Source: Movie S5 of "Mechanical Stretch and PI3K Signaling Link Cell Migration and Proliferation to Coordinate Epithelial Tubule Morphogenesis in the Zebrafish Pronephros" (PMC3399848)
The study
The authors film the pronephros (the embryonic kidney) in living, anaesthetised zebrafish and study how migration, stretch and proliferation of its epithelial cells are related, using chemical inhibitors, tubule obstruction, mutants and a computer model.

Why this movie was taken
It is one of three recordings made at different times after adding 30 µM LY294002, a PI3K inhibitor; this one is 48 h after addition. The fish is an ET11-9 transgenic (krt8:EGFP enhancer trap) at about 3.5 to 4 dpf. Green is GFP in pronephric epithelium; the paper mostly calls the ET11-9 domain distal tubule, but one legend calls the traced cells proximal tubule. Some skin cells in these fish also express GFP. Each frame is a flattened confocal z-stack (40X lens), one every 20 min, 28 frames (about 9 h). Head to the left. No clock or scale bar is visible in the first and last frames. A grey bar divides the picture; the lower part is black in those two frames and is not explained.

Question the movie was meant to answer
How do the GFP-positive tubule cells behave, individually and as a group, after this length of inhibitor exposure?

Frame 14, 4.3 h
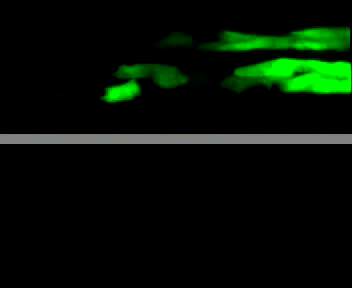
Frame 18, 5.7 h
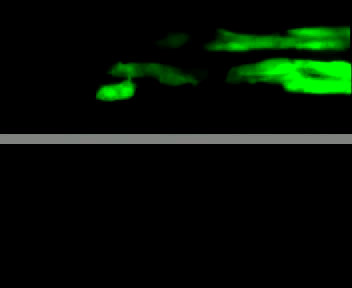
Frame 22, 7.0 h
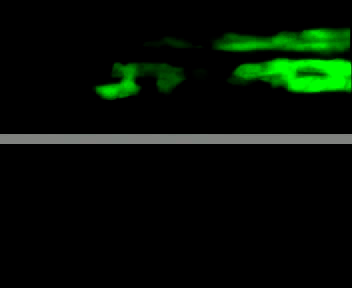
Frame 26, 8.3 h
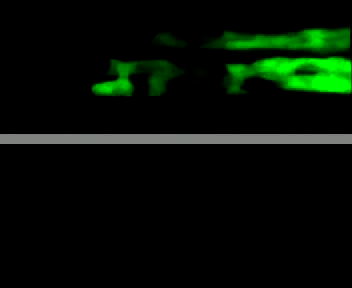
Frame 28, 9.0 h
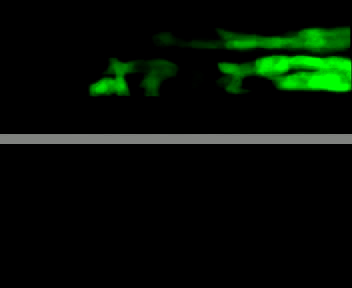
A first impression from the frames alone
Both tubules appear to reverse tailward and resume headward movement at nearly the same times. Seen: the other band's tip moves headward until about 5.0 h, backs up until about 7.0-7.3 h, then advances. In the close-ups, the front corner of the brighter band's wall also advances until about 4.7-5.0 h, slips tailward until about 7.0-7.3 h and then moves headward again. The headward end of the slit makes a similar excursion, but starts back earlier, near 4 h. This corrects Note 6, which said the brighter band showed no matching shift. The compact cluster does not move back over the same period, so rigid drift of the whole field does not fit easily. Inference: a shared influence such as luminal pressure or flow, trunk or gut movement, or a tissue-scale pull could make both tubules recoil together. Separate loss of polarity in each cell would not predict shared turning points. Saturation and block compression limit the edge measurements.

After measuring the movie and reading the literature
Parts of both kidney tubules slip back together
In one drug-treated zebrafish embryo, four of ten tracked patches (three overlapping ones on one kidney tubule, one on the other) slid a few micrometres tailward between about 5 and 7 hours, but a small shift of the fish or a coincidence cannot be excluded.

Two limits come first. The movie has no fixed landmark, so drift could not be corrected. And the test of whether the two tubules move together gave no significant link (p=0.15 at best for averaged traces).

Pronephric tubules normally creep headward. After two days in the PI3K inhibitor the paper says this stops, citing this movie. The first reader saw both tubules slip tailward from about 5 to 7 h and then resume.

Four of ten tracked features do slip: the rear, middle and tip of the upper tubule (10.8, 6.1, 4.7 px) and one wall corner of the bright tubule (6.6 px), all turning at 5.0-5.3 h whichever box, smoothing or scale is used. Six do not clearly slip, including the bright tubule's front wall. Restarts spread over 6.7-8.0 h, and the upper tubule regains only 2-3 px. So the title should read 'parts of both tubules', and 'resume together' is weak.

The argument against drift fails. The compact cluster does not retreat, but it stalls in the same window (-8.1, +0.8, -8.9 px over the three phases), as do the arch and the faint spot. After 7 h all ten features change velocity headward. If each kept its usual speed, eight of eight would need an extra tailward shift, though of unequal size (3.8-14.4 px). Seven non-overlapping features share motion beyond chance (p=0.013). Movement of the mounted trunk fits this, but a rigid shift alone does not: relative to the front pieces, the rear parts still slip 4.5-11.4 px. That may be bending, or real lengthening of tissue.

Other movies: two of two earlier inhibitor movies show no reversal. After drug removal, both tubules run tailward while skin and yolk drift headward, so genuine two-sided reversal exists here. In S10 one tubule reverses by about 25 px while its neighbour advances, showing that the tracker finds real one-sided reversals.

The paper reports reversals after flow loss, obstruction and washout, the last unexplained, but none in this movie in the passages read. Its still pair, frame 1 and about frame 19, falls inside the slip, so the traced cell's near-zero displacement hides an excursion.

My ranking: trunk movement plus uneven creep 45%, coincidence 30%, true shared recoil 22%, artefact 3%. The slips are seen; every cause is inferred, from one fish and one event. The original stack with skin cells visible would decide.

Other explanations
1. Independent fluctuations of overstretched, nearly halted cells that coincide, about 30%. For: tubule-to-tubule synchrony is not significant (p=0.15 to 0.56); one event, with the window chosen after viewing; restarts spread over 6.7-8.0 h. Against: turn-back times agree within one frame; the all-feature test gives p=0.013.

2. True two-sided recoil from a shared change in flow, pressure or tension, about 22%. For: larger slip toward the rear in the upper tubule; slips remain relative to front pieces; in S12 both tubules reverse against skin and yolk drift; flow loss reverses migration here. Against: same non-significant tubule-to-tubule test; front wall of the bright tubule does not reverse; absent in 2 of 2 earlier LY294002 movies; no flow or pressure read-out.

3. Display or projection artefact (saturation, fading, flattened stack) as sole cause, about 3%. For: saturated wall, 10% fading. Against: survives several thresholds, smoothings and log scale, and is present in the less saturated upper band.

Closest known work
Nearest: PMC3399848 (source; opened in passages). Same: tubule cells in this tissue reverse when flow is lost, during transient obstruction and after LY294002 washout. Left as new: only that parts of both tubules slip during continuous 48 h exposure, in 1 fish and 1 event, with cause unknown.

PMC5069491 (opened in passages): tubule pulled tailward before flow starts, then the direction reverses ('see-sawing of inter-tubular forces'). Differs: earlier stage, not a transient slip.

PMC4092191 (opened in passages): migration after laser injury; proliferation only in the injured tubule, so signals are one-sided. No reversal in the passages read.

PMC9322613, PMC9455417, PMC6131511 (search summaries only, not opened): injury-induced pronephros migration; no reversal in the summaries.

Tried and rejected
Drift correction: not possible, no landmark.
Cluster as fixed reference: rejected, it moves and stalls in the same window.
Pure rigid shift: rejected as sole cause, required shifts differ from 3.8 to 14.4 px.
Synchrony as proof of a link between tubules: not significant. Best lag between upper tubule and corner was 2 frames, not 0 (r=0.63).
Saturation or compression as sole cause: rejected.
Window-by-window displacement profile: too many gaps and jumps to use.
S10 skin-cell and S11 contralateral tracks: match scores 0.24-0.65, not used. S4 lower-tubule and S12 far-front and upper-patch tracks have moderate lowest scores (0.73-0.83); the kymographs show the same directions.

